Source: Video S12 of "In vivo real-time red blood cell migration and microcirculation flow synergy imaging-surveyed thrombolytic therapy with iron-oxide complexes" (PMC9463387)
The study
The authors clot a leg vessel of anaesthetised ICR mice by wrapping it in filter paper soaked in 20% ferric chloride, then follow blood flow with label-free capillary microscopy (CM) and laser speckle imaging, without treatment or after a clot-dissolving drug.

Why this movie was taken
It is the last time point, 12 h after injection, of the group given free urokinase (250 u per 25 g, tail vein). One greyscale CM panel, no dye or label: 420 nm light with crossed polarizers; red blood cells absorb this light, so blood should look dark. The camera ran at 60 frames per second at 11x magnification; playback speed and the scale of this resized file are not stated. No clock, scale bar or labels are seen in the two frames checked. These show different fields; why is not stated. Individual structures are not identified.

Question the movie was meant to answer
What is the state of blood flow and red blood cell movement in the leg vessels 12 h after urokinase?

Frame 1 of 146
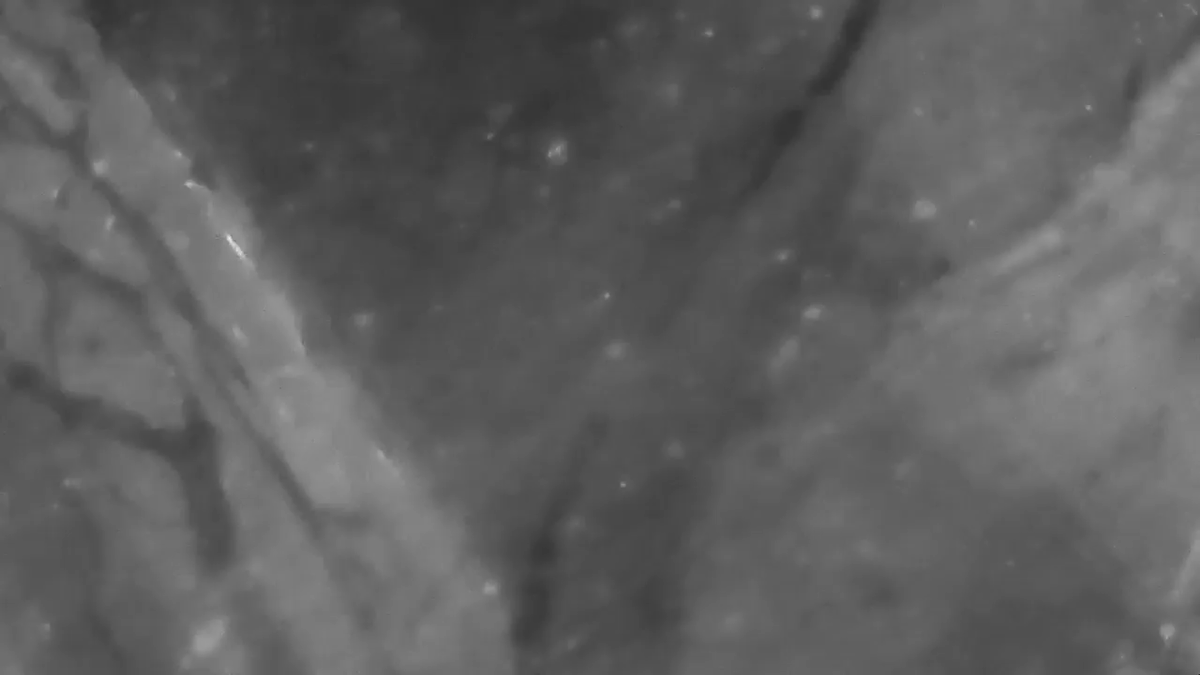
This is the blood supply of a living mouse leg, where red blood cells normally stream from arterioles through capillaries into venules, and their haemoglobin absorbs the 420 nm light so that filled vessels look dark. Ferric chloride injures the vessel lining; in other work on this model, platelets, fibrin and trapped red cells then build an occluding clot. Urokinase converts plasminogen to plasmin, which cuts fibrin. Free urokinase has a short half-life in plasma [PMC9618629], so little of it should remain at 12 h, and the movie probes the lasting outcome of one dose: do red cells move again, or has the vessel stayed blocked or clotted again?

At this moment some vessels clearly hold blood. In the tissue beside a pale band, probably connective tissue or fascia, narrow branches interconnect and one joins a wider trunk, whose dark column fades abruptly beyond the junction. Across the band, the deeper tissue shows only broken dark stretches along a faint course. These gaps could mean red cells packed in some segments and scarce in others, as in poor flow, but a vessel dipping out of focus would look the same. Stalled blood absorbs as strongly as flowing blood, so this frame shows filling, not flow; only red cell displacement in later frames can show that.

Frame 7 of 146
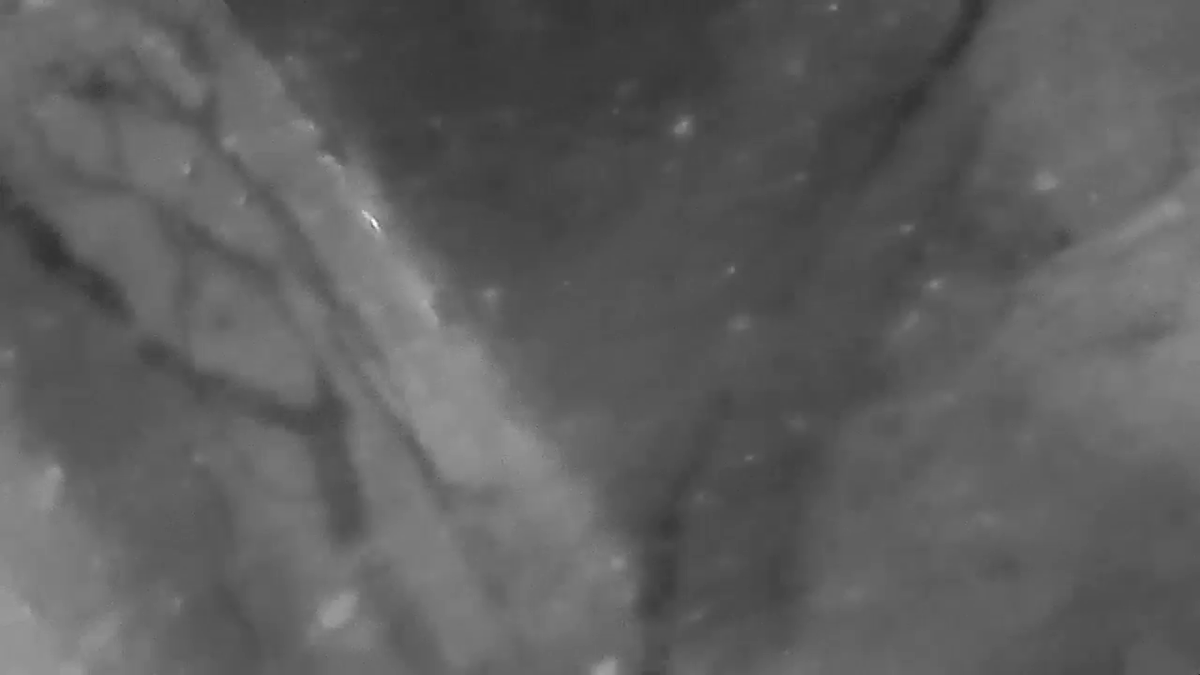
No change in blood flow can be read here: superficial network, pale band and deeper tissue all shift together without visible distortion. This fits the field being repositioned, or the whole leg moving, rather than a vessel dilating or a muscle contracting within view. While the tissue was nearly still beforehand, no red cell displacement could be made out, but so few frames cannot prove stasis.

The shift extends the view of the superficial vessel. The branch feeding the junction continues into a wider, darker stretch of blood, separated from it by a short pale gap. Haemoglobin is therefore concentrated unevenly along this course. Packed red cells beside a plasma- or clot-filled segment could explain that, as could narrowing or a dip below focus. The abrupt fade beyond the junction and the broken deep column keep their places in the tissue, so they belong to the vessels or their depth rather than to uneven lighting. Neither identifies a residual clot, so urokinase's lasting effect remains undecided.

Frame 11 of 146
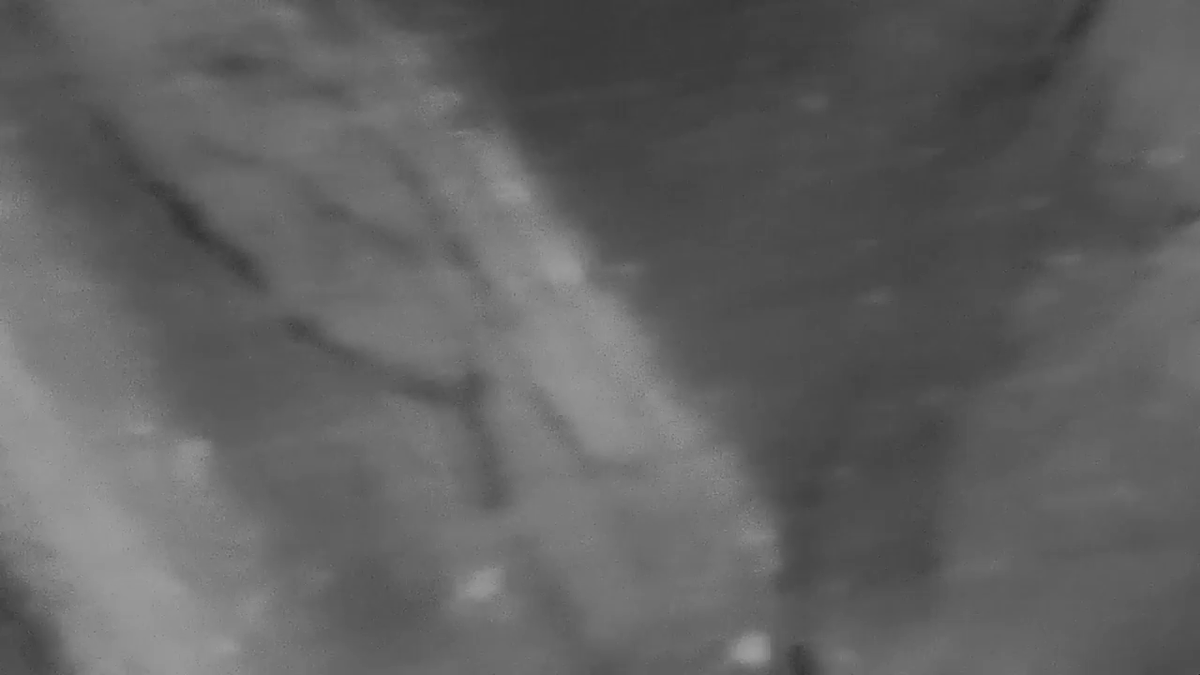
Red cell flow still cannot be judged, but the pale gap in the superficial vessel is now better constrained. It holds its place between the wide dark stretch and the branch feeding the junction, both while the tissue is almost still and after the whole leg view shifts again. A plasma gap carried by flowing blood would be expected to travel along the vessel, so a fixed cause looks more likely: stalled plasma, a red-cell-poor clot, local narrowing, or a dip out of focus. With so few frames at an unstated playback speed, this remains tentative.

The shift also reveals that the wide stretch tapers and fades at its far end, so the densest blood occupies a limited segment. Packed red cells there would fit sluggish flow, but depth could produce the same pattern. The superficial vessels look thinner and the fine network fades only as motion smears the image, so this is no evidence of vasoconstriction or capillary emptying.

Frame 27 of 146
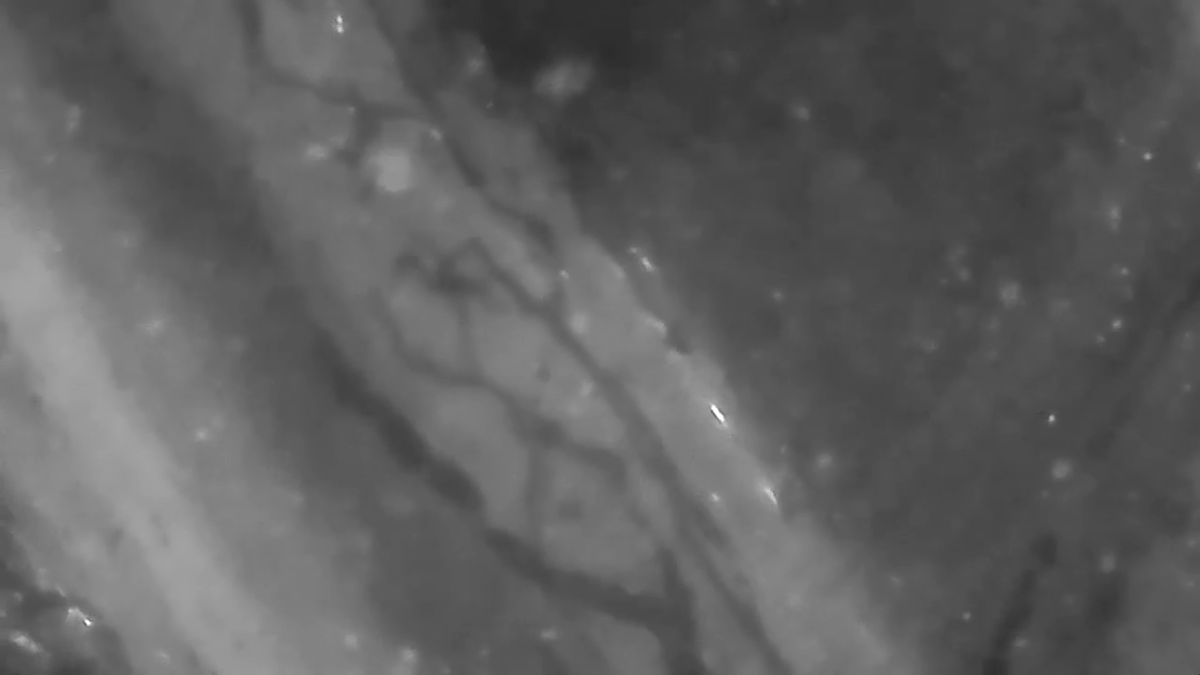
Red cells fill a continuous superficial network. As the leg view settles, capillary-sized branches reappear as closed meshes between the wide vessel and long, narrow vessels running beside the pale band. Their return supports motion blur, not capillary emptying, as the reason they faded. The shift also brings in the network's far end, away from the junction: beyond a small tangle of capillaries, beside a pair of bright spots, another narrow vessel gives off a side branch. Connected loops could give blood alternative routes around a blocked segment, but filling alone cannot show that they carry flow.

The supposed gap upstream of the junction now shrinks to a slight notch between nearly continuous dark columns. This corrects my emphasis on a distinct pale segment: a local narrowing or a bend in depth fits better than a long plasma- or clot-filled stretch. The abrupt fade beyond the junction persisted even when sharp, before leaving view, so it remains unexplained.

Once the tissue is almost still, no red cell displacement is discernible. Uniform columns could be stalled, or streaming without resolvable gaps, so recovery after urokinase stays undecided.

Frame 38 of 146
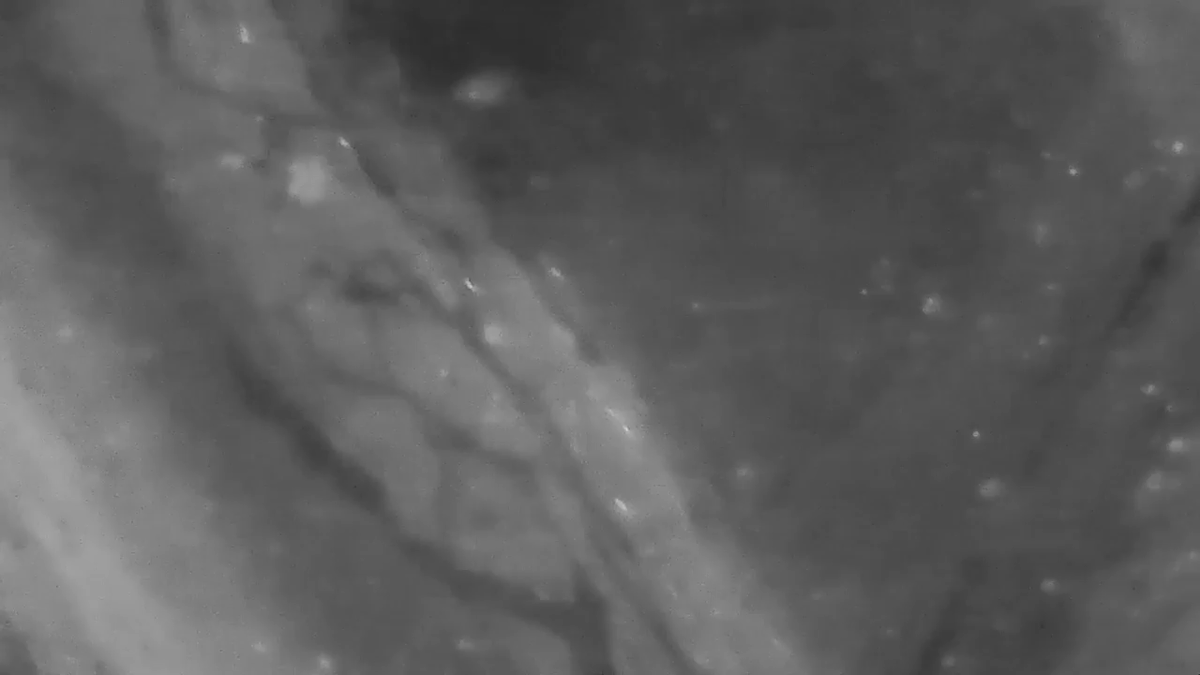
The superficial network keeps its red cell filling, with no resolvable passage of red cells. While the leg view drifts only slowly, the wide column, its notch and the capillary meshes hold the same pattern relative to the tissue, and no pale plasma gap or dark cell train travels along them. This adds to the hint of stagnant blood, but a fast, densely packed stream would look equally uniform, and movement between frames could be missed.

A final, faster shift moves superficial and deeper tissue together and blurs the fine branches, so their fading is not capillary emptying. It brings the upper dark stretch of the deep vessel, seen at the start, back into view, apparently in line with the lower one across a faint interval. Haemoglobin signal is therefore still interrupted there. A red-cell-poor clot or collapsed segment could do this, but so could overlying tissue or depth. Reopening by urokinase remains unproven.

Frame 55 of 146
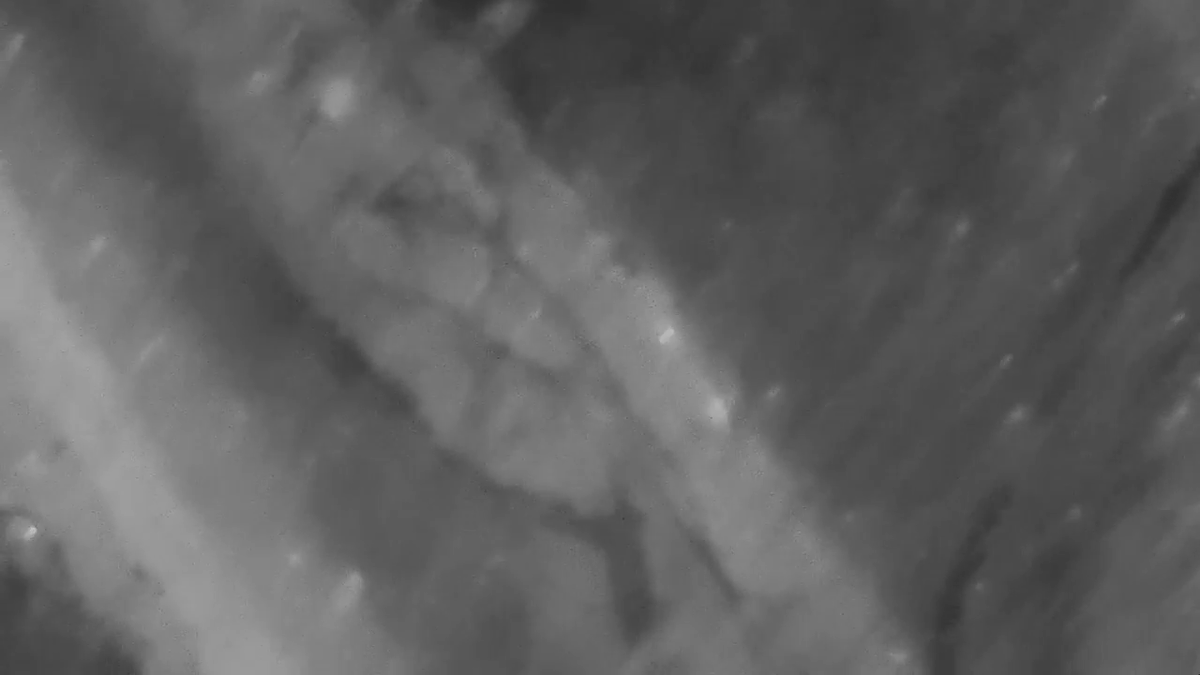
The deep vessel holds more haemoglobin than its faint outline suggested, with both stretches turning darker and better defined while the tissue drifts only slowly. Because the striated tissue around them, probably muscle, also gains definition, a change in focus or depth explains this better than refilling with red cells. The faint interval between the stretches persists, so a local clot, a collapsed segment or a dip in depth all remain possible.

The superficial trunk's end returns to view, still fading beyond the junction, and the narrow vessel beside the pale band disappears at about the same level. Two neighbours fading together points to overlying tissue or a shared dive, which weakens the case for a clot plugging the trunk alone.

No red cell train or plasma gap visibly travels along any vessel. The late blurring of the meshes accompanies a faster shift of the whole leg view, so it does not show emptying. Perfusion after urokinase remains undecided.

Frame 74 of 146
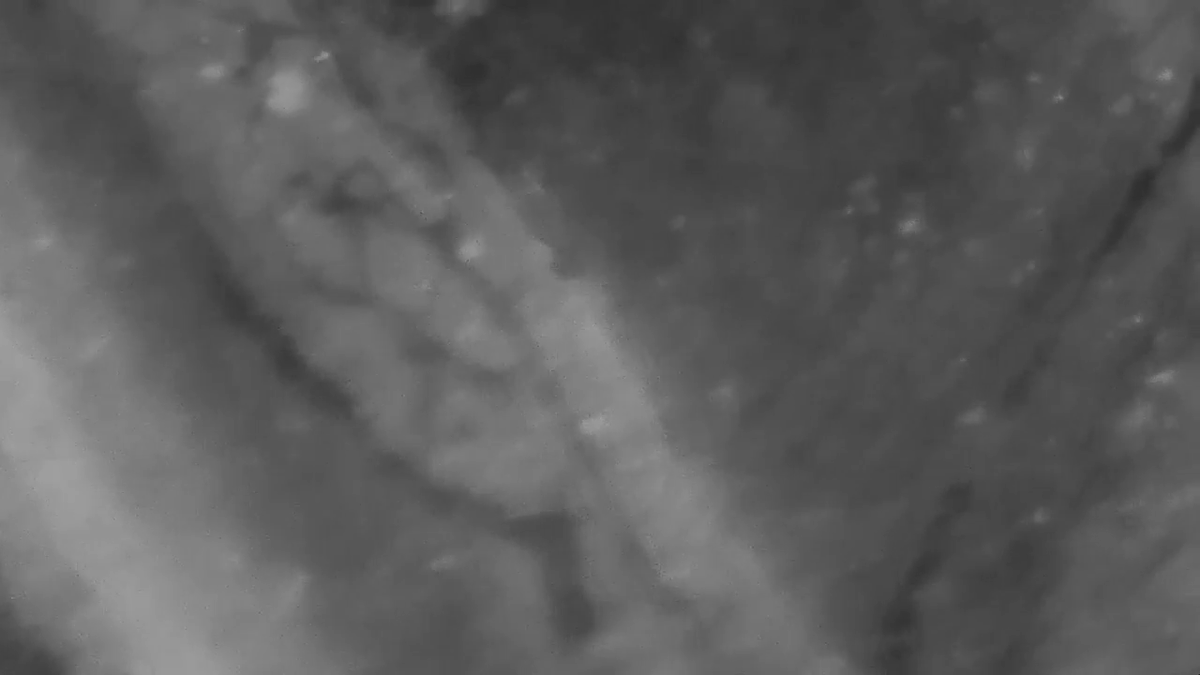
Red cells still fill the superficial network, and no cell train or plasma gap visibly travels along it. During two nearly still spells, the wide vessel, its notch and the capillary meshes repeat the same pattern, and a small dark spot inside one mesh stays fixed in the tissue. That spot is probably a capillary seen end-on, or a tiny pool of red cells, rather than a circulating cell. This repetition slightly favours slow or stalled blood, but dense, fast flow could leave equally uniform columns.

The deep vessel now looks more continuous than I described: its upper stretch tapers toward the lower one, leaving only a short faint interval. A long clot-filled or collapsed segment there becomes less likely, although a short block or dip in depth could remain.

Between the still spells, all tissues step together in one direction without rebounding, which suits repositioning better than breathing or pulsation. The fading meshes again follow this motion, so restored perfusion after urokinase remains unproven.

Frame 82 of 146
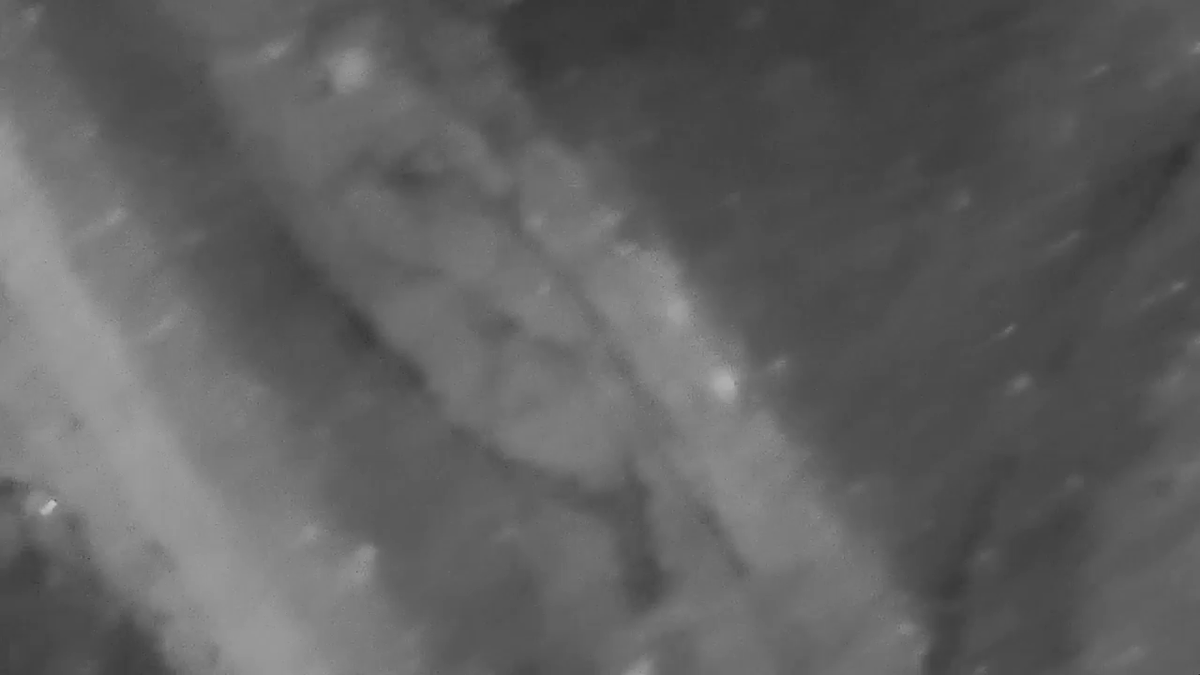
Red cells keep the superficial vessels filled, and another brief calm gives a clear view of that filling without any resolvable passage. While the tissue is almost still, the wide vessel has a slightly beaded, notched column, and the same swellings recur frame after frame beside closed capillary meshes. Fixed beading suggests uneven vessel calibre, or packed stationary red cells, rather than cell clumps carried along. Stalled blood is still slightly favoured, but dense flow through an irregular vessel would keep the same outline.

The narrow vessel beside the pale band is now traceable past the junction, yet it again fades at nearly the same level as the trunk. This supports a shared dive or overlying tissue over a plug in the trunk alone. The deep vessel keeps its faint interval.

The whole leg view then shifts quickly, smearing the meshes and deep vessel together, so their fading is no sign of lost filling. Urokinase's lasting effect remains undecided.

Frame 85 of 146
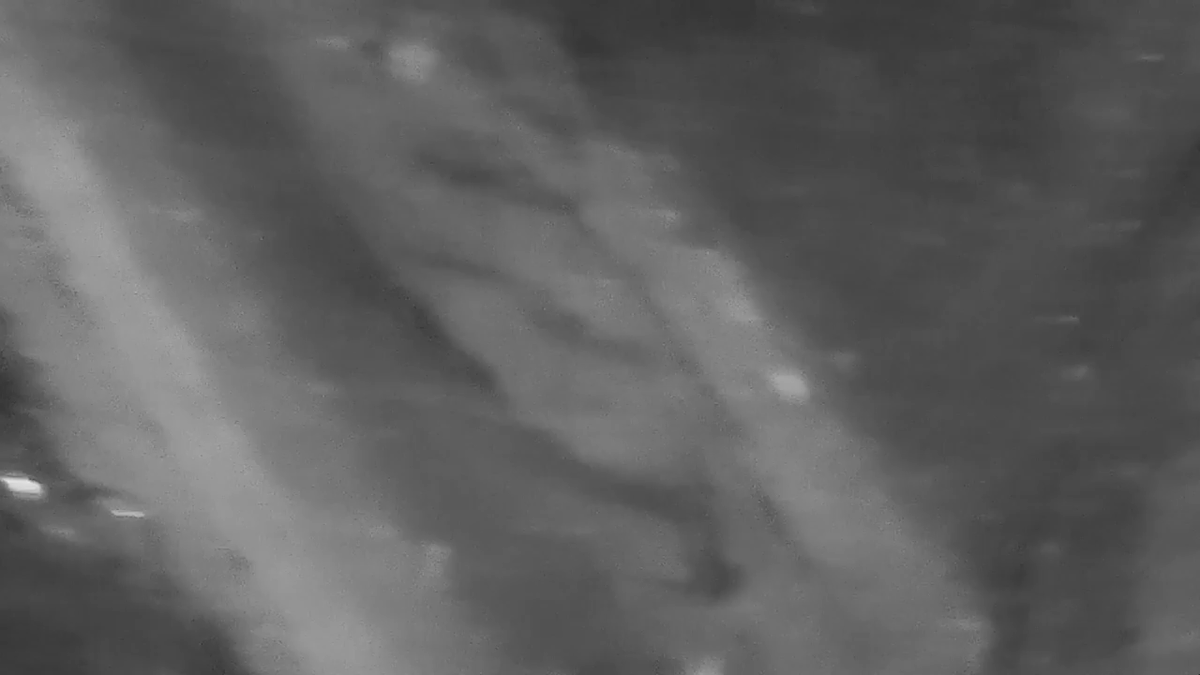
Red cells still fill the superficial network as a connected ladder. In a brief, nearly still spell, capillary cross-links join the wide vessel to the long narrow vessel beside the pale band, and that narrow vessel becomes one nearly unbroken dark column past the trunk junction. Its return right after a blurred view means it was never drained. The loops could let blood bypass a block, but no plasma gap or cell train shifts between the two sharp views, and the dark spot inside its mesh stays put. So brief a spell adds little to the case for stalled blood.

The whole leg view then shifts sideways. Cross-links lying along the motion stay visible as dark streaks, while those crossing it vanish and the trunk looks reduced to a knot. Because the loss depends on vessel direction, it is motion blur, not capillary closure or trunk constriction. The deep vessel keeps its faint interval in the sharp views, and reperfusion after urokinase remains unproven.

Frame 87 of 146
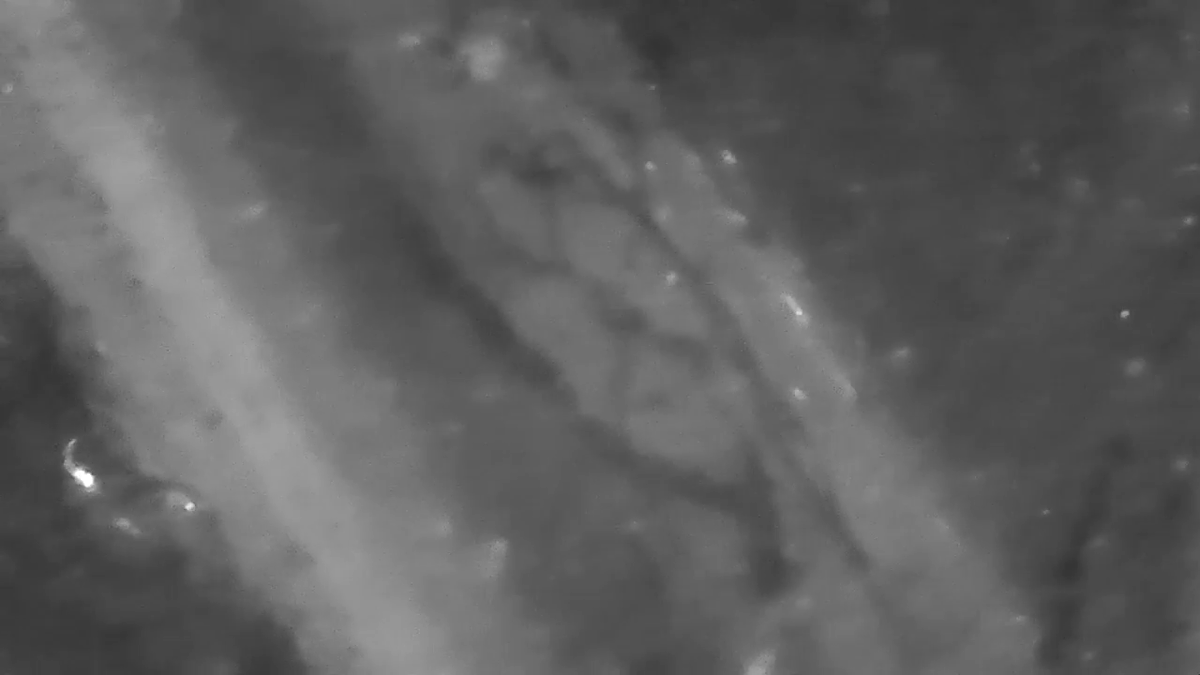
Red cells had not left the capillary meshes: within two frames, as the sideways shift of the leg view slows, the cross-links lying across the motion return in their former places, and the trunk stretches back from a knot into a short dark column below the junction. Capillaries recruited by fresh flow would not be expected to reappear together at the moment the tissue slows, so this supports motion blur over closure or constriction.

The dark spot also returns inside its mesh, again fixed in the tissue. The narrow vessel beside the pale band is traceable past the junction and fades near the level of the trunk's end, so a shared dive or overlying tissue still explains both better than a plug in the trunk alone. Across the band, the deep vessel regains its dark stretch as everything sharpens, which is not refilling.

No plasma gap or red cell train can be followed in so short and blurred an interval, so it adds nothing for or against flow after urokinase.

